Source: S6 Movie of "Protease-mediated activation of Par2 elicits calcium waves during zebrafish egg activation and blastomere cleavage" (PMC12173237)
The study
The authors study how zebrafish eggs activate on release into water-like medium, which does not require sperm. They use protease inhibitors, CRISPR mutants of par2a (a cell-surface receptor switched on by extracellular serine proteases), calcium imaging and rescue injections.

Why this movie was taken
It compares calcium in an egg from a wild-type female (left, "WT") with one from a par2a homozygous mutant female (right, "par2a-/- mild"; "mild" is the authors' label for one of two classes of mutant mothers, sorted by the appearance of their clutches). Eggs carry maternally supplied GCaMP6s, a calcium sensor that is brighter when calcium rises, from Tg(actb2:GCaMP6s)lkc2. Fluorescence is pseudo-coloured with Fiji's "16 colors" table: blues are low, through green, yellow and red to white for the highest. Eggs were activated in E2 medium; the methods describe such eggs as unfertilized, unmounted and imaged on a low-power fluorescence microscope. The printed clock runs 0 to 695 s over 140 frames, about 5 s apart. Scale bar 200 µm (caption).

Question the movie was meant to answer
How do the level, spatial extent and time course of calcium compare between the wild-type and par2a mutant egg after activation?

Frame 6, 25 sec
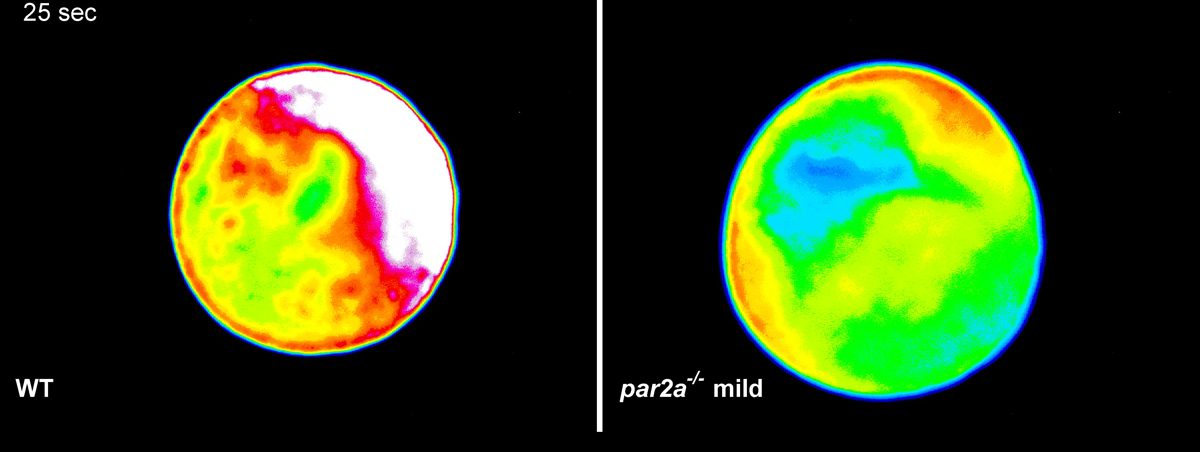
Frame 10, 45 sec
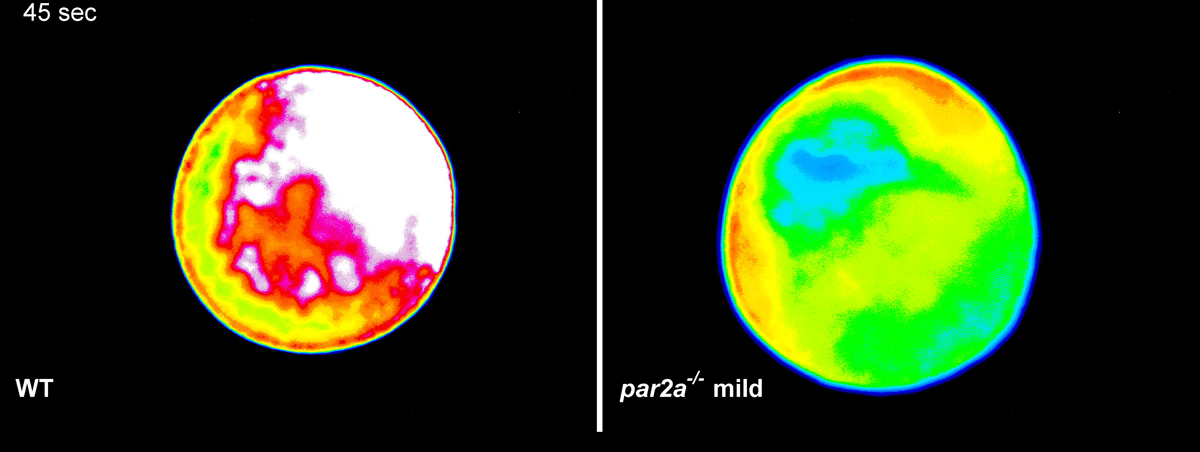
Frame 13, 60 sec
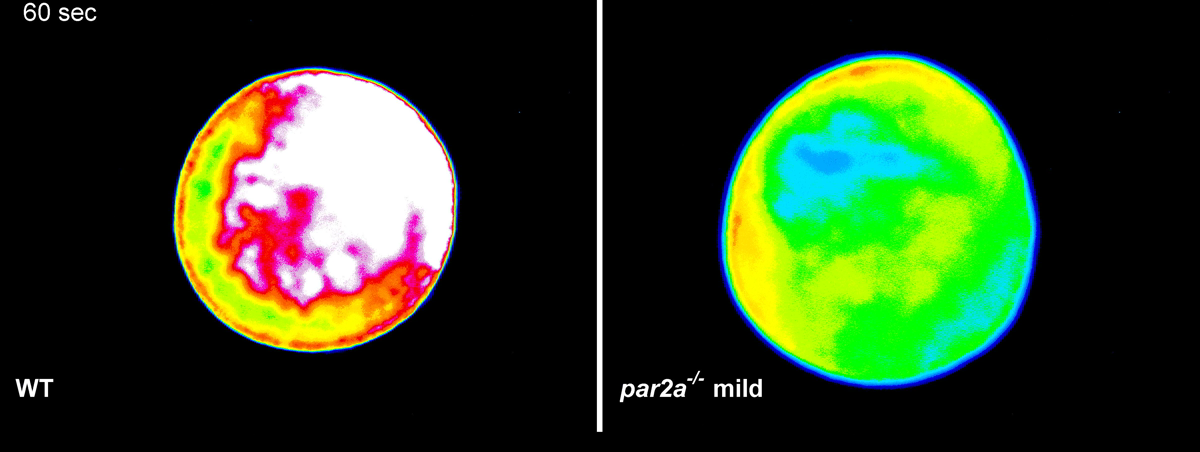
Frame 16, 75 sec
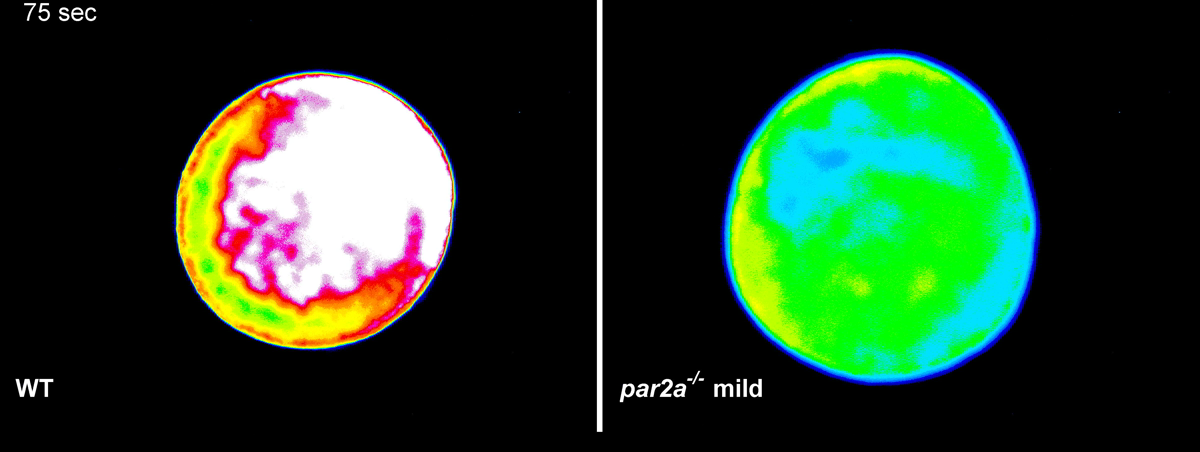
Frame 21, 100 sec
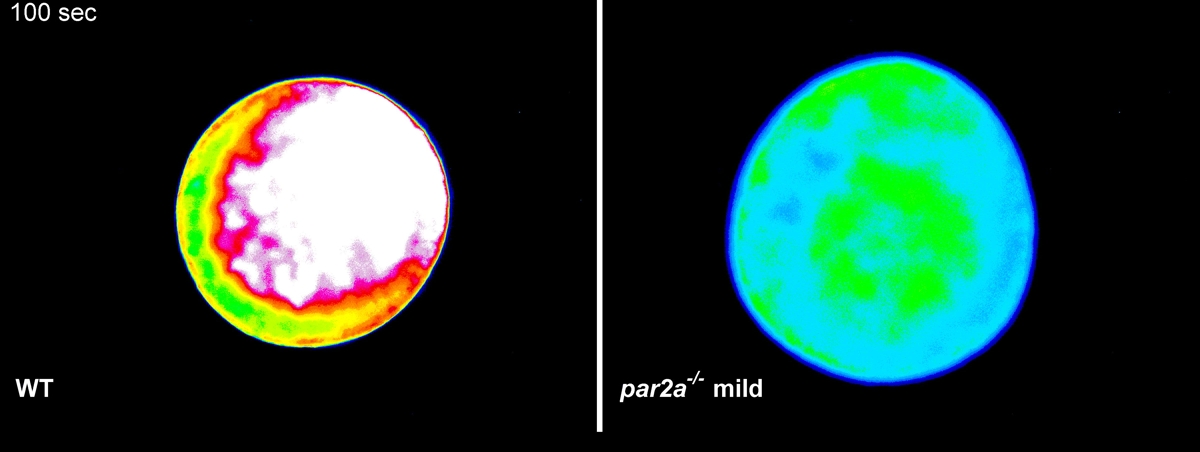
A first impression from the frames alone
The last calcium arc lies about where the calcium front stood at 25-35 s. Seen: the inner edge of the saturated cap at about 25-35 s, the inner edge of the saturated core at about 255-315 s and the final arc at 435-515 s follow nearly the same curved line (matched by eye on the close-ups). The notes treat front slowing and arc persistence separately. Inference: a fixed structure, such as a ridge of thicker, store-rich cytoplasm or a change in excitability, may both slow the advancing release and clear last. The arc would then be a map of the egg's architecture rather than only a leftover of the signal.

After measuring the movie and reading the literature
Last calcium arc only roughly matches early front
In one normal zebrafish egg, the strip where calcium fades last lies close to where the calcium wave had reached at about 30-35 seconds, but the strip drifts and is offset from where the wave slowed, and no counterpart was seen in five other normal eggs, so it is no good evidence for a fixed structure.

Limits first: this is one egg; 0 of 5 other control eggs shows a comparable arc, only one of those (S7) being a fair side view; and the tests that would settle cause (calcium-insensitive reference, ER marker, unsaturated data) cannot be run here.

When a zebrafish egg meets water, calcium release sweeps across it and fades. In this normal egg the wave enters from the upper right, floods much of the disc by about 90 s and fades over ten minutes, leaving an off-centre arc. The first reader proposed that the arc lies where the wave stood at 25-35 s, and that one fixed structure explains both.

Seen: after registration to the egg outline, the arc is real and near the early front. Its ridge lies at 0.38 to 0.32 of the radius at 435-515 s; the front stood at 0.45, 0.40 and 0.31 at 25, 30 and 35 s. At 435-495 s, 58-68% of the arc lies in the band reached at 25-35 s, against a rotated mean of about 20%; but small rotations fit as well or better, and the 30-40 s band fits best. Rotation mainly tests whether the arc is on the side where the wave began. The core edge at 275-315 s is not on the line: it is at 0.08-0.15 and sweeping past.

In favour of the reader: the front slows modestly at 20-30 s, places reached at 25-35 s clear latest, and the 25 s front resembles the late ridge in shape (r 0.82-0.87 at 495-515 s). Against: the slow stretch lies outside the ridge; slowness and clearing are uncorrelated; later, slower stretches clear earlier; and the ridge drifts to 0.22 by 695 s. Texture shifts hint at moving cytoplasm or rolling, weakly.

A simpler account (inference) is that the starting side stays high longer (Spearman -0.66) while the rim clears first. A radius-plus-tilt model overlaps 43% of the arc and explains 43% of the variance, without the dim centre. Sibling eggs weaken it: correlations are negative in 4 of 5 at an absolute threshold but clearly so in only 2 of 5 with own-peak thresholds, and S7's last region was reached slightly late (images). Saturation hides true peaks.

The paper reports whole-egg measures and, in the text and figures seen, not the arc. Searches found no matching report. Result: approximate coincidence in one egg; shared-structure interpretation not supported; low interest.

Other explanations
1) Fixed ridge or store-rich band that both slows the front and clears last (first reader). About 10%. For: a real modest slowdown at 20-30 s (class 13.5-14.5: 88-100 s per R, against 48-72 at 30-35 s); clearing is latest (485-490 s) where arrival was 25-35 s, so the 25-30 s bin is both slow and late-clearing; 25 s front and 495-515 s ridge have similar shape (r 0.82-0.87). Against: the slow stretch (s 0.45-0.50) lies 0.07-0.18 R outside the ridge; slowness and clearing time are uncorrelated pixel by pixel (-0.09 to 0.02); for those classes the front is slower after 40 s (105-180 s per R), where clearing is earlier (440-460 s); the ridge moves; 0 of 5 other control eggs. If the whole egg rolled or its cytoplasm shifted between 30 s and 435 s, the offset would be less telling; this was not resolved.

2) Cytoplasm thickening or streaming toward the animal pole, or the egg rolling, so the late arc is GCaMP-rich cytoplasm rather than high calcium. About 20%, may coexist. For: leftward texture shifts of about 2-5 px in several blocks at 375-515 s agree with ridge drift; the paper describes ooplasm streaming. Against: several block correlations are weak or negative, and other blocks barely move; no calcium-insensitive reference.

3) Artefact of saturation or 16-step colours. About 3%. Against: the arc appears below saturation and persists across classes. The remainder is unknown.

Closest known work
Nearest opened: PMC12173237 (source): same eggs and wave, but only whole-egg means. What is left as new is just the spatial comparison of arrival with clearing in one egg.
PMC12176225 (primer, opened by keyword): wave reaches the antipode within 1 min; nothing on local persistence in the passages read.
PMC7574550 (review, opened by keyword): single waves in medaka and frog, zebrafish wave on spawning; cites Lee 1999 and Sharma and Kinsey 2008 (title: regionalized calcium signaling in zebrafish fertilization; neither opened).
PMC4227238 (Xenopus review, opened by keyword): animal-to-vegetal wave at about 10 microns/s; no arc.
PMC2109987 (medaka wave, Gilkey 1978): tried, not in the open collection.
The exact comparison was not found in the searches made; calling regional calcium differences a known kind rests partly on established knowledge.

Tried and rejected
Fixed-line test: rejected, ridge and core edge both move. Local slowness test: a modest slow zone exists but is displaced from the arc and uncorrelated with clearing. Edge of the dim central patch as a fixed barrier: its outer edge moves from s 0.63 to 0.37 between 0 and 10 s. Texture flow to prove rolling: only suggestive, fails in late frames. Sibling arrival/clearing correlations: no consistent rule. S1 is a weak test because the eggs move between frames 14 and 16 and the start is partly missed.

